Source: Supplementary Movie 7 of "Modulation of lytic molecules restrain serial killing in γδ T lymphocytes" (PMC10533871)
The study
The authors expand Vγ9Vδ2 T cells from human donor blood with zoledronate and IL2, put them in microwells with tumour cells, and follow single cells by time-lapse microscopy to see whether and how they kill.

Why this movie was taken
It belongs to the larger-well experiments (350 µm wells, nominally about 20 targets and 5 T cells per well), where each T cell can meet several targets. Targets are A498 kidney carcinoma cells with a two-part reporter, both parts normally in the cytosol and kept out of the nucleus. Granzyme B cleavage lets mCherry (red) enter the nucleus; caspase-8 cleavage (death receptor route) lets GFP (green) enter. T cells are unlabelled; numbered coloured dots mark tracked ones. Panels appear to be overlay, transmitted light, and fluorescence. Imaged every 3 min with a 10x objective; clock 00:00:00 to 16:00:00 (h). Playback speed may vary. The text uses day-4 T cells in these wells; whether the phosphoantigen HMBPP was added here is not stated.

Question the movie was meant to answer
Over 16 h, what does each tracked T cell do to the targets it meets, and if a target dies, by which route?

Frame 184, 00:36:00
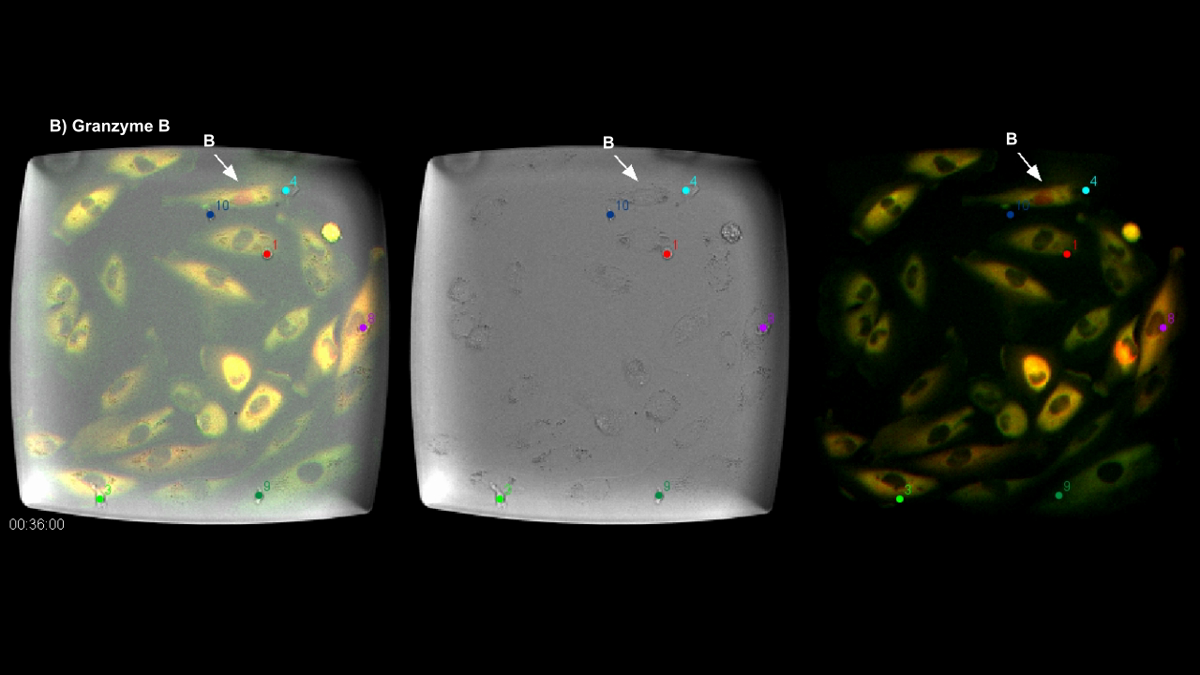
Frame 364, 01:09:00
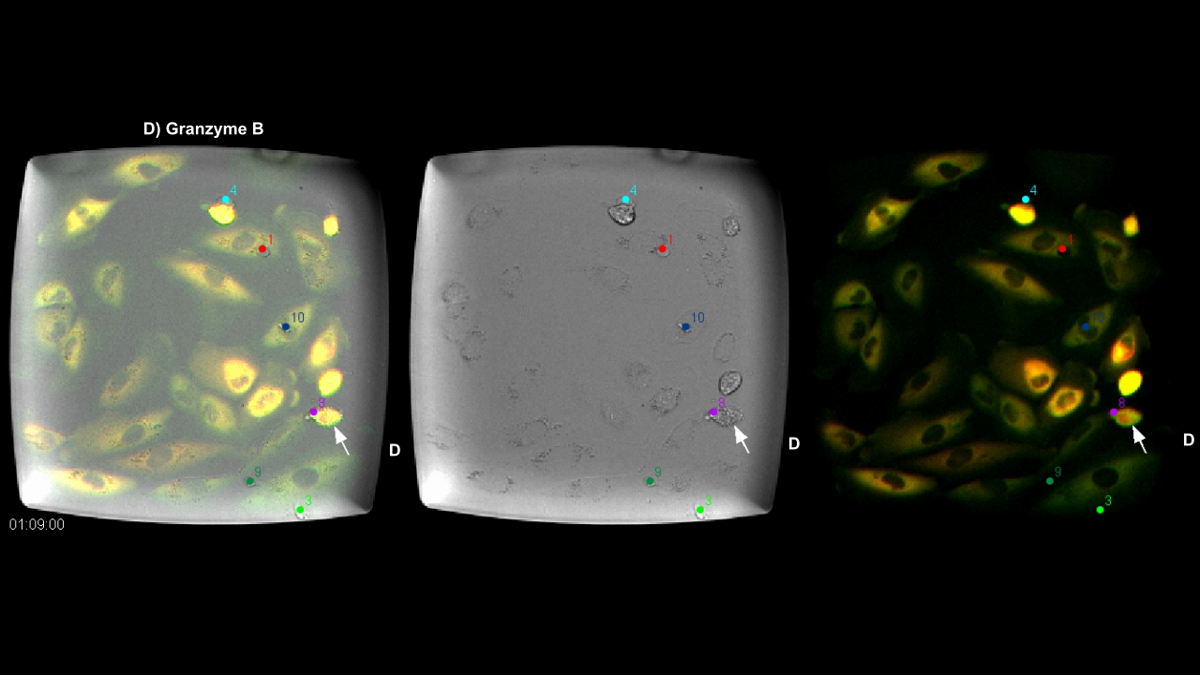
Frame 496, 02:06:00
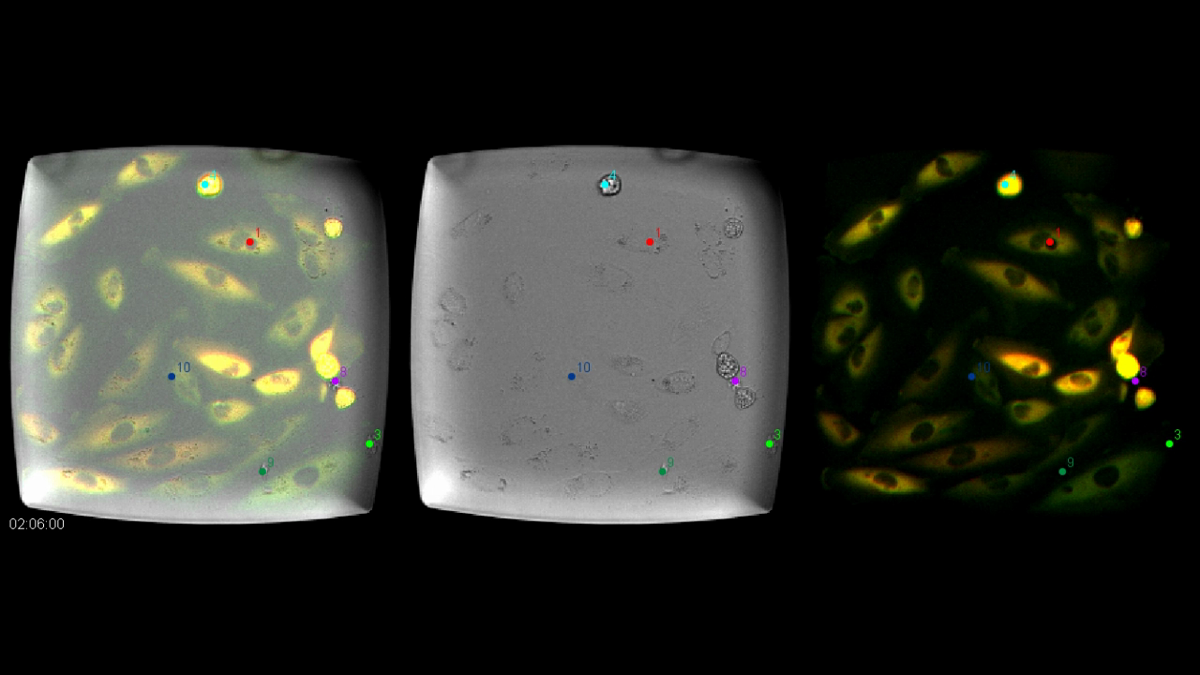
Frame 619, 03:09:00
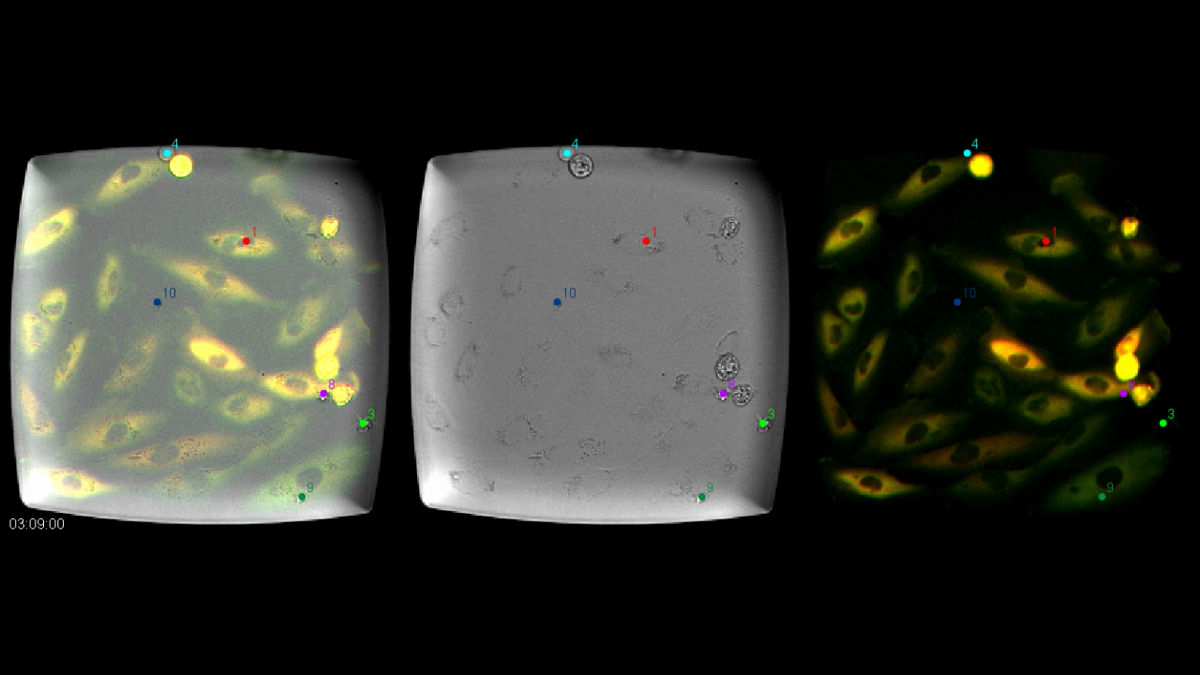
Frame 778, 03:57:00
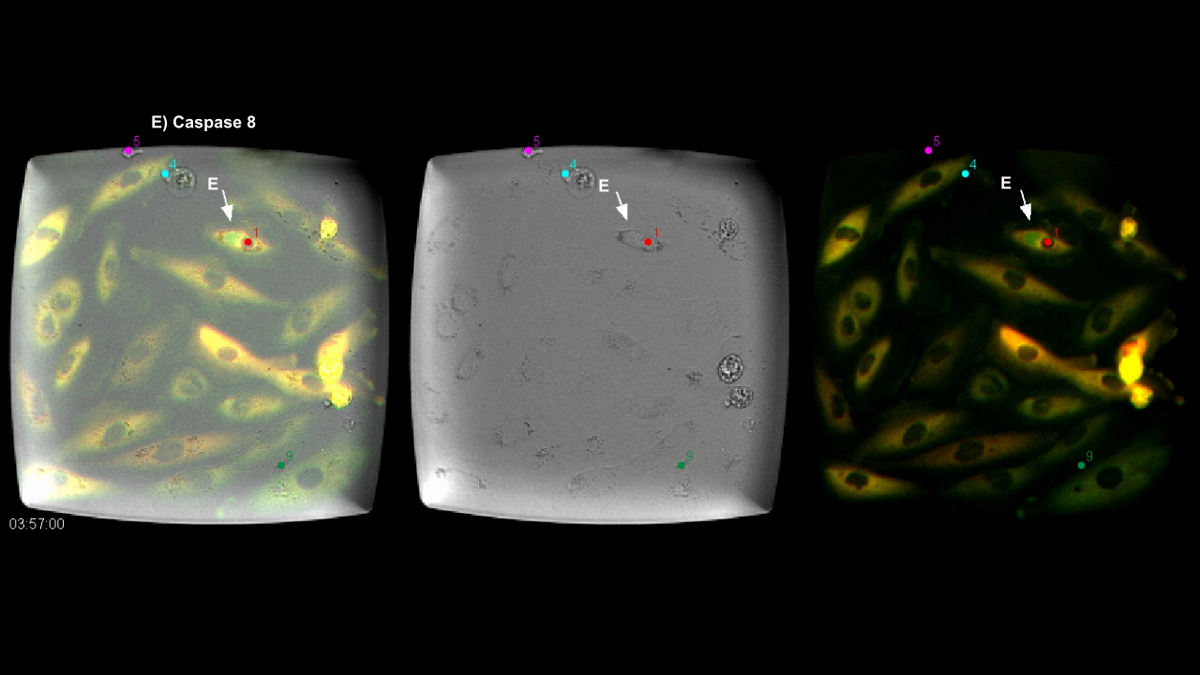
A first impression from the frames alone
Corpses with a live T cell attached appear to rupture sooner than abandoned ones. Seen across frames and notes: the delay from rounding to loss of soluble reporter is about 3 h for B (T cell 4 attached, dividing there about half an hour before rupture), 7 h for E (T cell 1 attached), 8 h for C and 11 h for D (T cell 8 beside both but probably dead after about 03:24), and over 12 h for A (no tracked T cell attached for long). The order follows live occupancy and does not sort by death route. Inference: an attached T cell may keep damaging the corpse through late perforin release, pulling or ion imbalance, so secondary lysis would be partly imposed. This matters because it decides how fast intracellular contents leak. The main rival is size: A and D are the smaller corpses and lasted longest. There are only five corpses.

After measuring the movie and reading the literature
Dead tumour cells burst at very different times
Five tumour cells killed by γδ T cells stayed intact as rounded corpses for about 3 to 13 hours before bursting; the two that still had a living T cell attached burst first, but five corpses in one well cannot show that the T cell caused it, and corpse size explains the order at least as well.

The decisive tests, removing the T cell after collapse or blocking perforin then, cannot be run on these movies. What can be tested goes mostly against the proposed cause.

When a γδ T cell kills an A498 cell here, the target rounds up into a bright corpse and hours later loses its soluble reporter. The first reader saw that this delay varies widely and proposed that a living T cell on the corpse shortens it.

The delays are real in 5 of 5 corpses: about 3.1 h for B, 6.4 h for E, 7.8 h for C, 11.2 h for D and 12.6 h for A. The drop takes 6 to 24 min, with bright-field swelling where resolved, while neighbours stay bright. The two corpses with a T cell attached at rupture, B and E, burst before the three without. T cell 4 even divided against B half an hour beforehand.

The causal reading is not supported. Two against three can give no better than p=0.10. In the first 120 minutes after collapse, a window no lifetime truncates, D was occupied for 111 of 111 tracked minutes, as fully as B, yet lasted 11.2 h. Its T cell later looked degenerate, so 'live' occupancy could rescue the idea only by a judgement by eye. The two smallest corpses are the two slowest, though B and E are equal in size and differ twofold. The final swelling looks alike with a T cell (B, E) and without (C, A).

Movie 2 is the only other testable movie of five opened. Its attached corpses ruptured at 2.9 and 3.4 h, and those the killer had mostly left at about 1.8, 3.5 and 5.2 h (p=0.40). Pooling all ten gives p=0.129. Without the earliest unattended corpse it is 0.032, so the verdict is sensitive to one corpse and I do not call the effect excluded.

The authors time events up to target death and T cell release, and mention attachment after death. The supplementary figure for this experiment plots killing rates, routes and time to death, not rupture. The nearest paper I opened timed apoptosis to secondary necrosis under CD8 T cells; the subset with more perforin had both shorter contacts and faster necrosis.

I conclude that this is ordinary secondary necrosis with large variation between corpses. That occupancy speeds it is untested, at about 13%. What is left as new is a set of ten delays in one target line, without an established cause.

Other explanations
1. Attached live T cell hastens rupture: about 15%. For: Movie 7, 2 of 2 attached before 3 of 3 unattached (p=0.10, the minimum possible); Movie 2 attached at 2.9 and 3.4 h. Against: D, full early contact, 11.2 h; E, continuous contact, 6.4 h; Movie 2b kill 1 or 2 at 1.8 h (1.1 h if identities are swapped) with the T cell mostly elsewhere; Movie 2 alone p=0.40. No degranulation is visible or measurable. D can be reconciled only if its T cell was already failing, which is a judgement by eye.
2. Corpse size as the main driver: about 20%, overlapping with the best explanation. For: A and D smallest and slowest. Against: depends on C's size; B and E equal in size but 3.1 and 6.4 h.
3. Common cause (a fitter T cell hits harder and also stays): plausible, not separable. T cell 4 divided, T cell 8 degenerated.
4. Time bias: total contact is capped by lifetime. Removed by the fixed 120 min window, which gave no ordering.
5. Artefact (focus, bleaching, saturation): rejected for the rupture times. Reporter falls over 6-24 min with bright-field swelling while neighbours stay bright. Saturation hides any earlier slow leak in B, C and E.

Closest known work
Nearest opened: PMC9043813 (passages). CD8 memory T cells on NALM6 targets, apoptosis then secondary necrosis seen as sudden loss of soluble fluorescence with volume increase, timed per target. Same event as here. Differs: compares subsets; the subset with more perforin had shorter contact and shorter apoptosis-to-necrosis time, which runs against 'longer contact, sooner rupture' between groups.
PMC8323222 (opened at passages): NK-induced blebs rupture targets within 4-8 min. Same: effector-imposed rupture. Differs: primary necrosis, not a corpse hours later.
PMC8410835 (abstract only): additive sublethal CTL hits. Differs: before death.
PMC12401683, PMC10307625 (abstracts only): NINJ1 drives rupture after apoptosis.
PMC10533871 (source, opened): attachment after death noted, rupture not timed.
Left as new: only the per-corpse delays for γδ T cell kills of A498 (10 corpses, Movies 7 and 2). In 8 searches I found no test of post-death occupancy against rupture time.

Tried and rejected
C needed a higher tracking threshold; the first D track had a wrong seed and was redone. Dot colours confuse purple 8 with magenta 5, so C and D whole-life contact is a range checked by eye. Bright-field segmentation rejected (merges neighbours); the bright-field ring disagrees with fluorescence for E (13.1 against 20.6 µm), so all sizes are rough, and the -0.97 size correlation mixes two measures and is not relied on. Movie 2b kills 1 and 2 touch at 02:00-02:15, so identities are inferred; swapping them gives 1.1 and 6.0 h and the same pooled p=0.129. Attached or not in Movie 2 was classified by eye, and cells there are crowded, so a thin contact could be missed. Rounding cells at 07:18, 09:24 and 11:18 respread or blebbed and were not counted.

